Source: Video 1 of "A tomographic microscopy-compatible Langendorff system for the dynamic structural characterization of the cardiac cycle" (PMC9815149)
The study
The authors adapt an isolated, perfused (Langendorff) heart system to a synchrotron beamline, to image heart structure in 3D through the heartbeat by X-ray phase contrast tomography.

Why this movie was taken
It is the main proof-of-concept time-series, one slice through the heart of a 12-week-old female Wistar rat, untreated, unstained, beating spontaneously and hanging freely from cannulae. The slice covers the region where left ventricular wall, septum and right ventricular wall join. Grey levels are X-ray phase contrast. The movie is not one real beat: projections (1 ms exposure) from 199 heartbeats during the first 180° of rotation were sorted by ECG phase and reconstructed at 1 ms steps over about 190 ms. Inset, top left: ECG of one full beat; the green dot is the reference (0 ms, taken as start of ventricular contraction), the moving red dot the current time-point. Central ring artefacts come from the imaging. Pixel size 2.75 µm; scale bar 1 mm.

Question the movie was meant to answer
Can the walls, cavities and finer structure of a beating heart be followed through the cardiac cycle, and how do they move relative to the ECG?

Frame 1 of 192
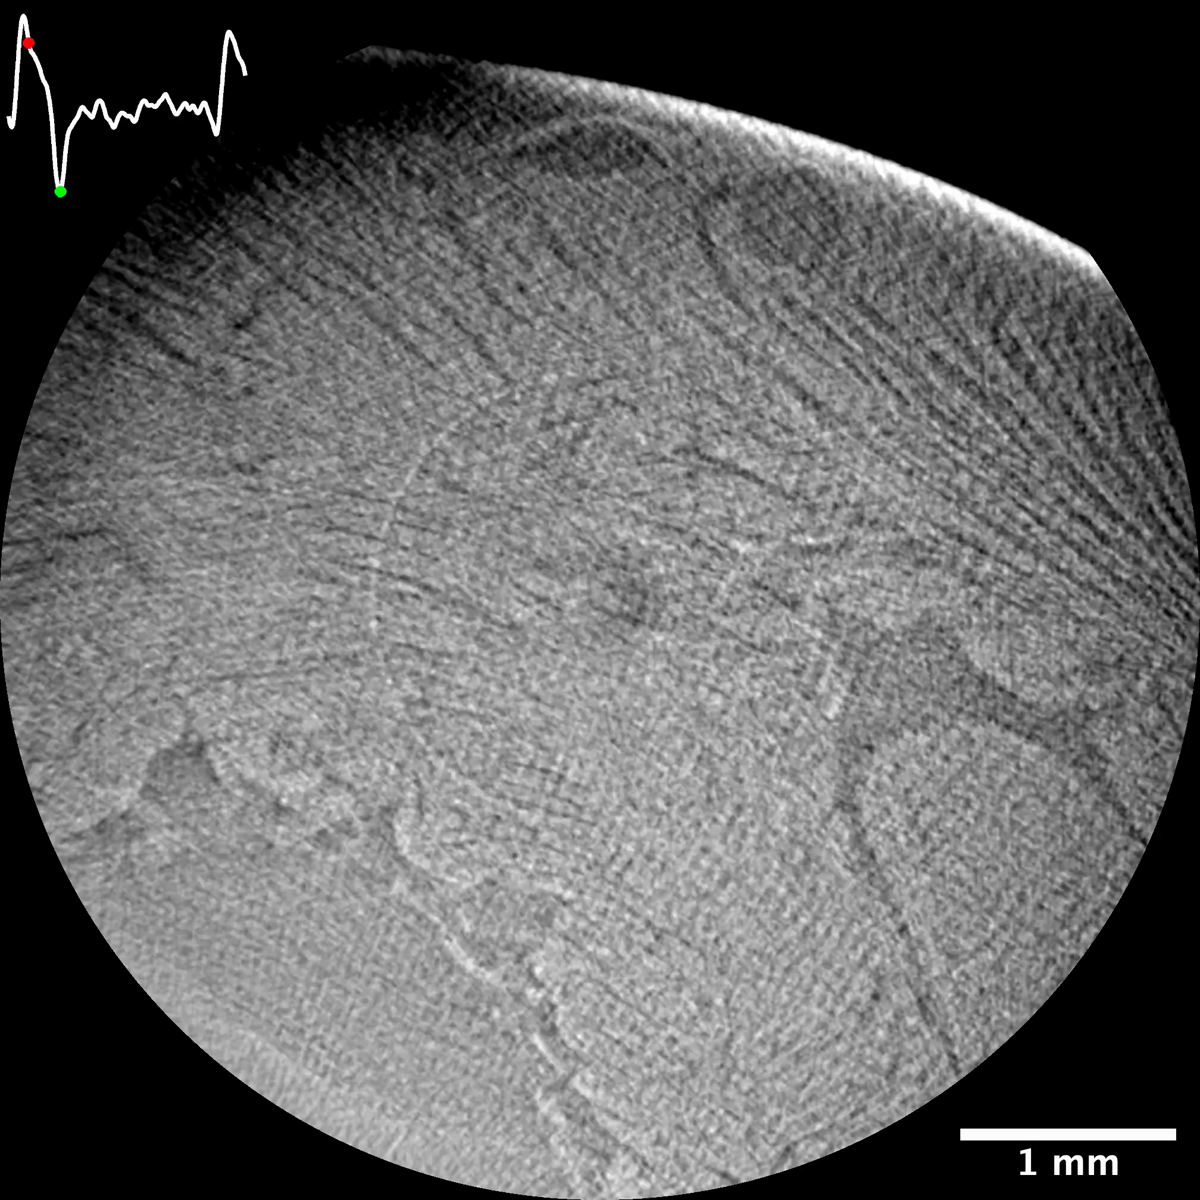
This isolated rat heart is in the late-diastolic state just before its ventricles shorten: the ECG marker lies just past a sharp peak and about 30 ms ahead of the trough taken as contraction onset. In such hearts, depolarisation spreads from the atria through the conduction system, and calcium entry and release then activate the myofilaments, so force lags the electrical signal. Peak and trough are about 35 ms apart, longer than a normal rat QRS of about 14 ms (PMC8016255), so the peak could be atrial or part of a broadened ventricular complex. Langendorff perfusion supplies the coronaries backward through the aorta, so the ventricles beat without normal filling and ejection.

Thick left ventricular wall meets the septum and right ventricular wall here. The large cavity with a ragged, trabeculated endocardial border is probably the left ventricle, and the narrow clefts across the septum, curving around a rounded muscle bundle, are probably the right ventricular cavity. Dark, roughly parallel lines separate groups of myocytes, most clearly where they fan out beneath the epicardium, and are probably cleavage planes between sheetlets. Oval profiles near the surface may be coronary vessels.

The open left cavity and visible clefts fit relaxed muscle, but one phase cannot prove it. The series, an average over many beats, will test whether walls thicken, cavities narrow and sheetlets reorient, and when relative to the ECG.

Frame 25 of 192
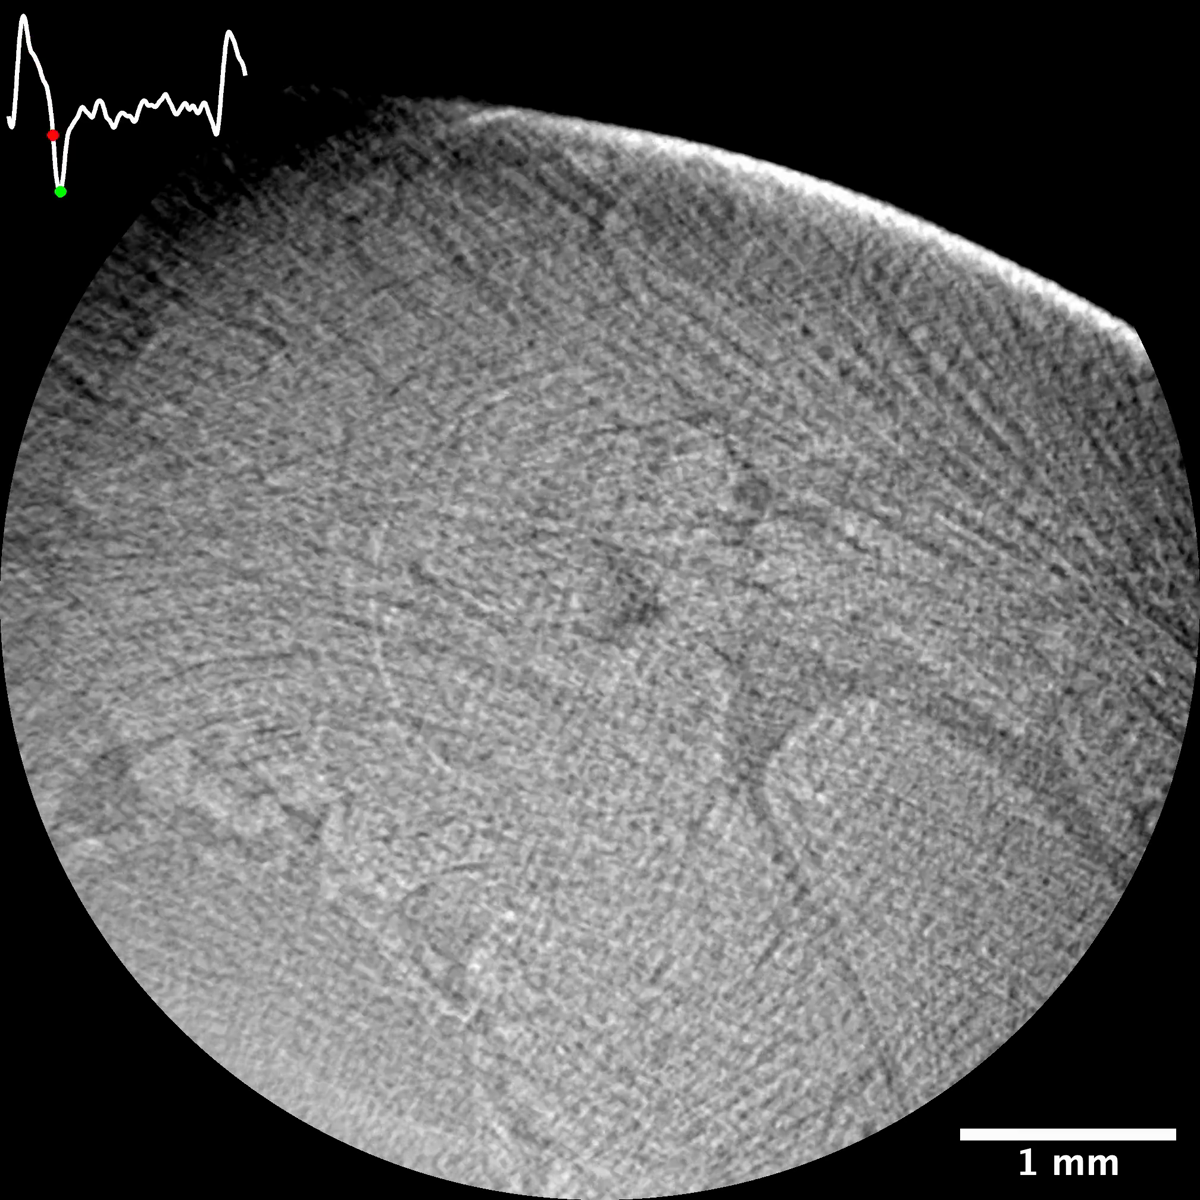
The walls have started to move before the ECG reference, mainly as one block sliding sideways. They stay nearly still for the first few milliseconds, then speed up gradually, so the reference does not mark the first mechanical movement at this slice. The left ventricular wall, septum, right ventricular cleft, trabeculated left endocardium and superficial oval profile all shift about 0.25 to 0.3 mm toward the left ventricular side, while the epicardium also moves inward by about 0.2 mm. Septal thickness changes little, so this is displacement rather than local thickening.

A shift shared so evenly by every layer fits swinging or turning of the freely hanging heart. Atrial contraction or early-activated myocytes elsewhere, probably with calcium already released, could be what pulls on this segment. Above the rounded right ventricular bundle the cleft narrows and the neighbouring muscular projection loses its distinct outline, which suggests that these surfaces are approaching.

The tissue also moves through the slice: a superficial oval profile fades and a small round one, possibly a vessel, appears deeper. Fainter subepicardial cleavage lines thus cannot yet be taken as sheetlets closing.

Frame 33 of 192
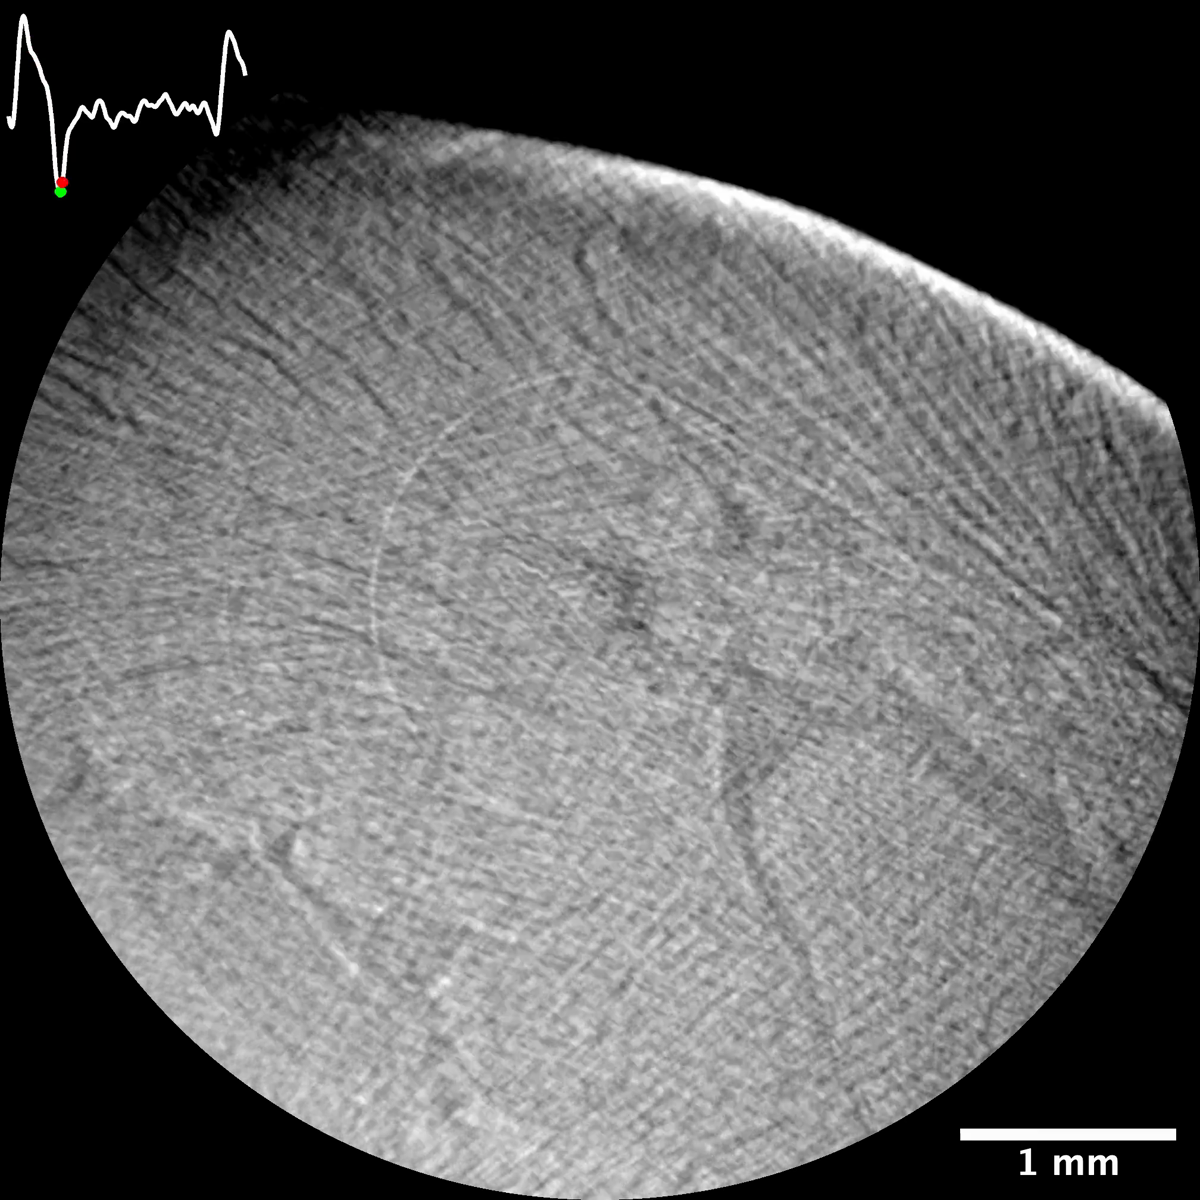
The ventricles switch from slow drift to fast inward motion at the ECG reference, which the marker has just passed. Before it, the epicardium creeps in at roughly 15 µm per ms, without pausing, while all layers keep sliding toward the left ventricular side by about 0.13 mm. Between the last two time-points the epicardium jumps inward by 50 to 100 µm over both ventricles. The ECG marker also advances almost two steps there, so part of the jump is probably a skipped time-point, but the wall is then moving at about 40 µm per ms. This abrupt speeding fits the reference as the start of ventricular contraction, probably as calcium-activated cross-bridges begin to shorten this segment.

Up to the reference, cleft, septum and left endocardium travel almost equally, so the septum has not measurably thickened.

At the same moment the deep muscle pattern is largely replaced and cleavage planes stand out again beneath the epicardium, including across the left ventricular wall. Their earlier fading was therefore not lasting sheetlet closure. Sheetlets may be tilting, as reported between diastole and systole in other hearts (PMC4044463), but tissue entering the plane explains the sudden change better. The deep, possibly vascular profile fades with it.

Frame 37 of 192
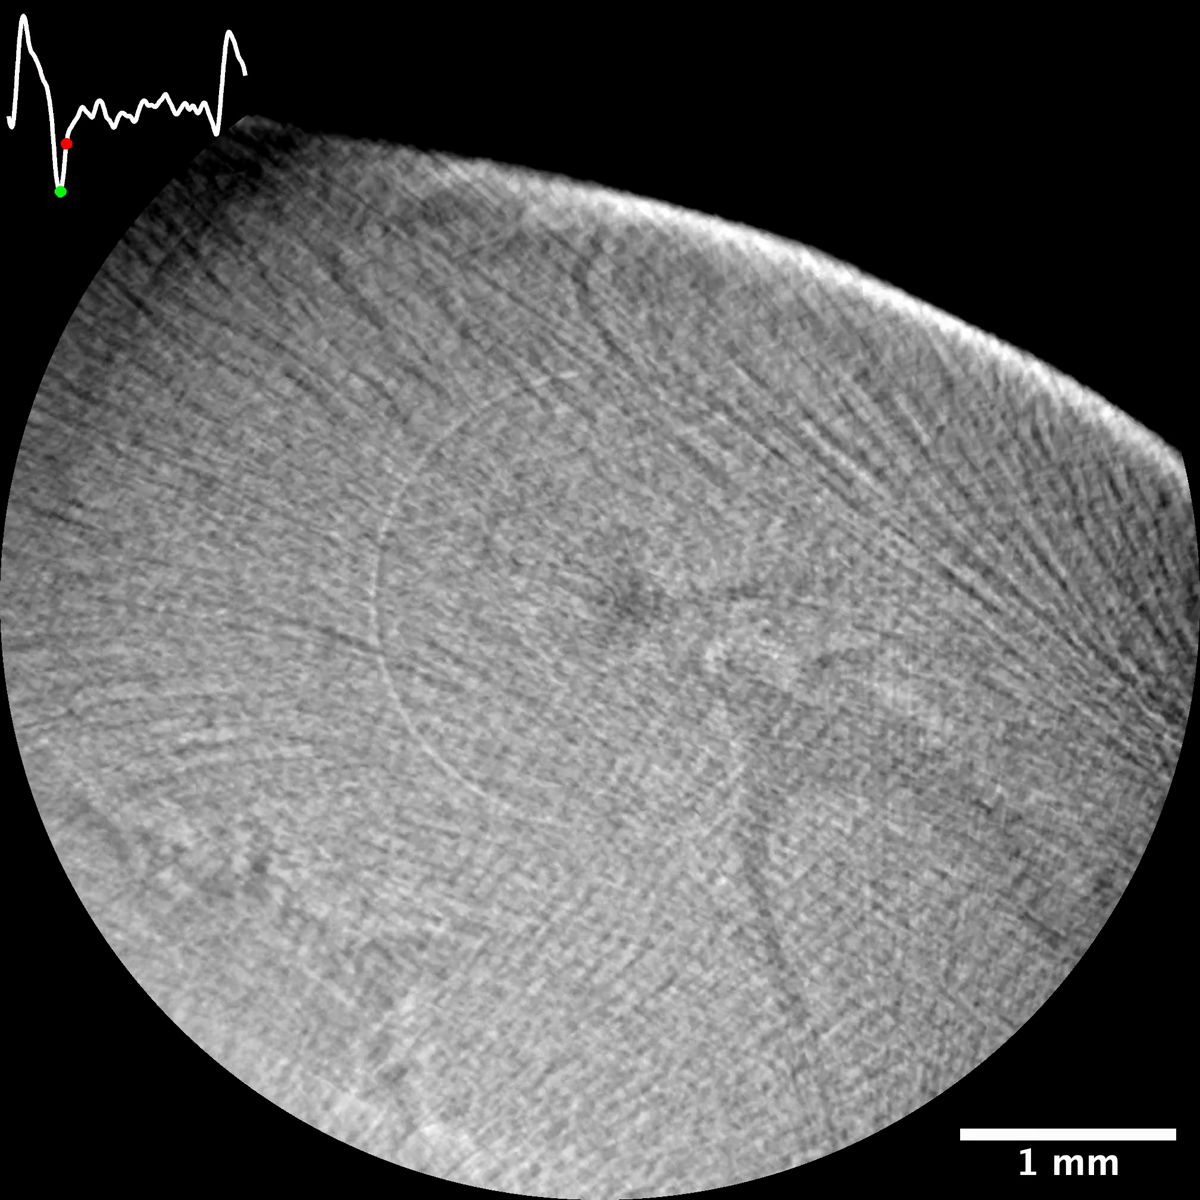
The ventricles are in early active contraction. As the ECG climbs back toward baseline over these few milliseconds, calcium-activated myocytes are probably building force and shortening. The epicardium moves inward by about 0.16 mm over both ventricles, at a nearly steady 40 µm per ms, so the surface is pulled in as one sheet rather than by one ventricle first.

The septal cleft hardly moves while the left endocardial border advances another 0.1 mm or so, which may be a hint of septal thickening. Shortening myocytes conserve volume, so the wall should thicken, but through-plane sliding could also produce this. A longitudinal view of the same series shows tissue moving along the heart's axis at a similar speed in this phase, probably as the ventricle shortens toward its base. Because the epicardium slopes, some of its apparent inward motion comes from that sliding. The cleft branch around the rounded right ventricular bundle fades and the left endocardial groove blurs, because facing surfaces close together or because they leave the plane.

Beneath the right ventricular epicardium, cleavage planes fan toward the septal insertion along longer, flatter lines. Sheetlets may be tilting, though new tissue may simply be entering the slice. A dark patch stays at the ring centre as tissue passes, so it is probably artefact, not vessel.

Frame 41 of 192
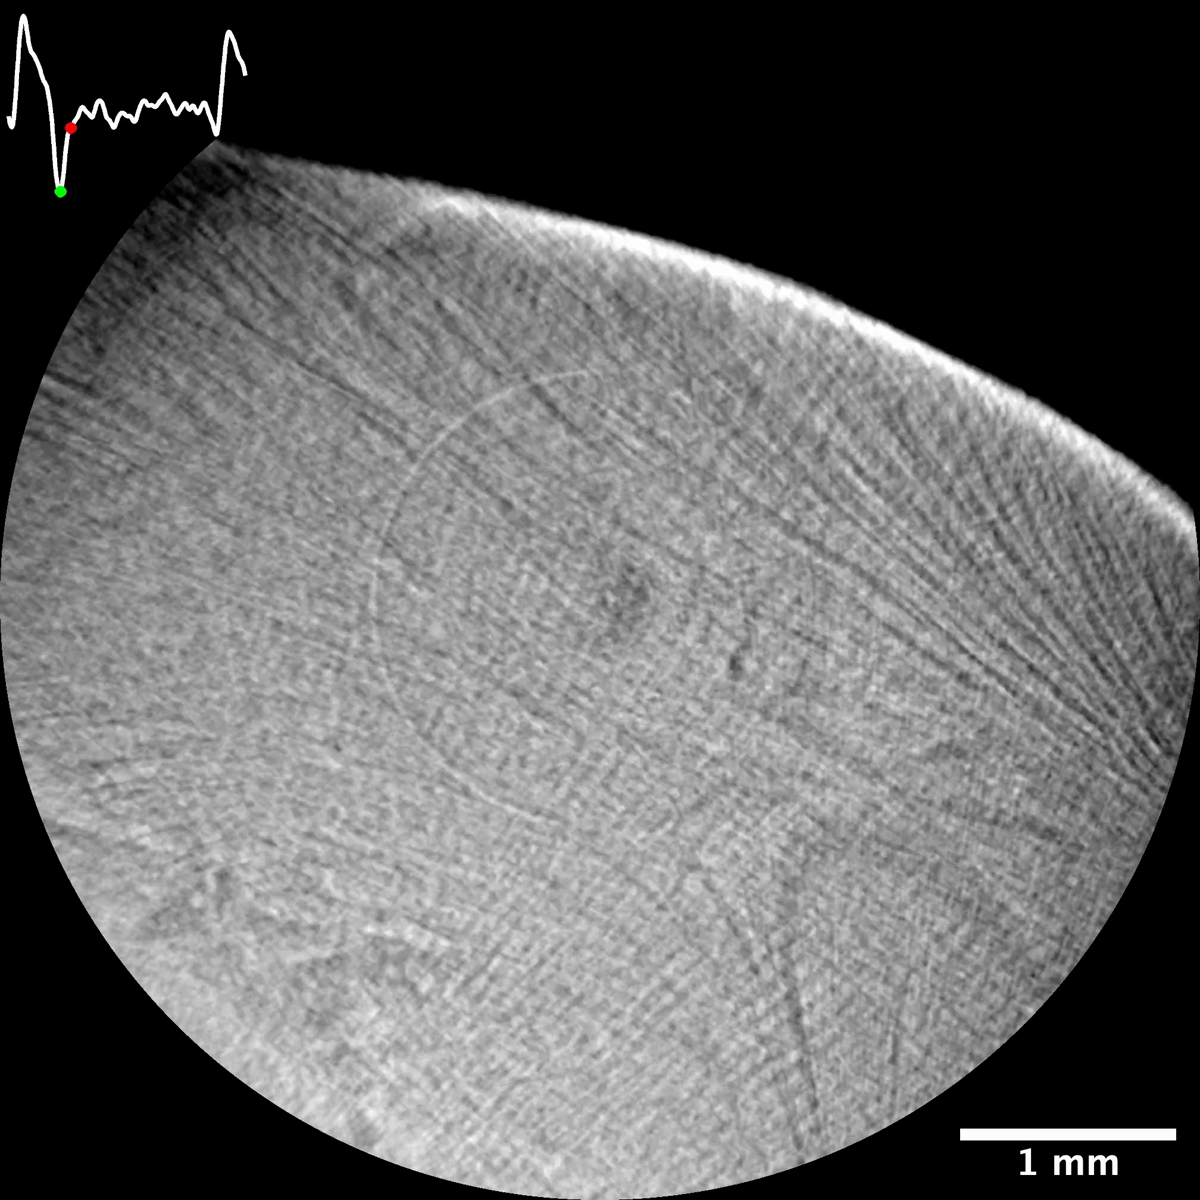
The ventricular walls keep contracting inward as the ECG settles toward baseline, at the highest surface speed so far. The epicardium advances about 0.16 mm over the left ventricle and 0.17 mm over the right, a difference too small to show that either side leads. The septal cleft moves again, by roughly 0.2 mm, but mainly along its own length, while the trabeculated left endocardium creeps perhaps 0.1 mm toward its cavity. This sliding points to longitudinal shortening or twist at least as much as to septal thickening.

The arched border of the rounded right ventricular bundle is visible again, so its earlier fading was not lasting closure of the cleft. The mottled tissue above it gives way to continuous, striated muscle, because surfaces pressed together or, more likely, because the plane now cuts deeper myocardium. Across the left ventricular wall, steep subepicardial cleavage planes are replaced by longer oblique ones. This fits sheetlet tilting, but the same through-plane motion could produce it.

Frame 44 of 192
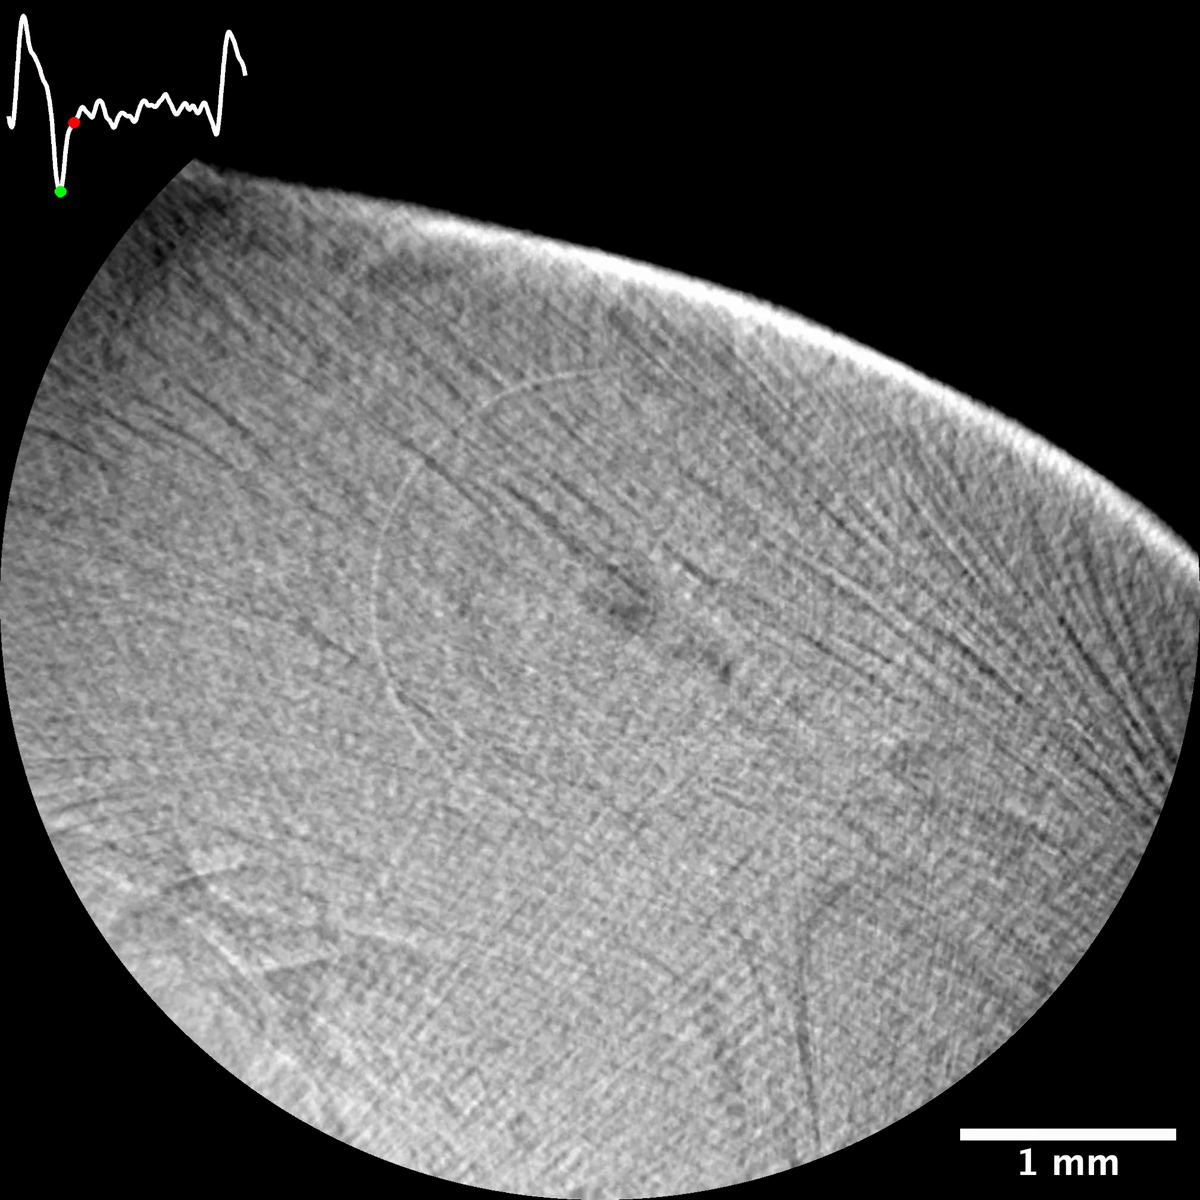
The ventricles keep contracting inward at close to peak speed, and both sides still move together: over about 3 ms the epicardium advances about 0.12 mm over the left ventricle and 0.13 mm over the right. The arched right ventricular bundle travels inward somewhat further, by perhaps 0.2 mm, while the adjoining cleft shows almost no sideways shift. This continues the earlier sliding along the cleft, probably through longitudinal shortening or twist.

The trabeculated left endocardium hardly advances inward, though its folds become sharper. Because the overlying epicardium moved in, the left ventricular wall shows no added thickening in this interval. Through-plane motion could hide thickening, and a superficial, possibly vascular contour near the left ventricular epicardium is only weakly defined as tissue passes.

Beneath the right ventricular epicardium, cleavage planes near the insertion stand steeper again and the long oblique ones look more broken. The flattening noted earlier was therefore not steady sheetlet tilting, and a changing tissue plane explains it at least as well.

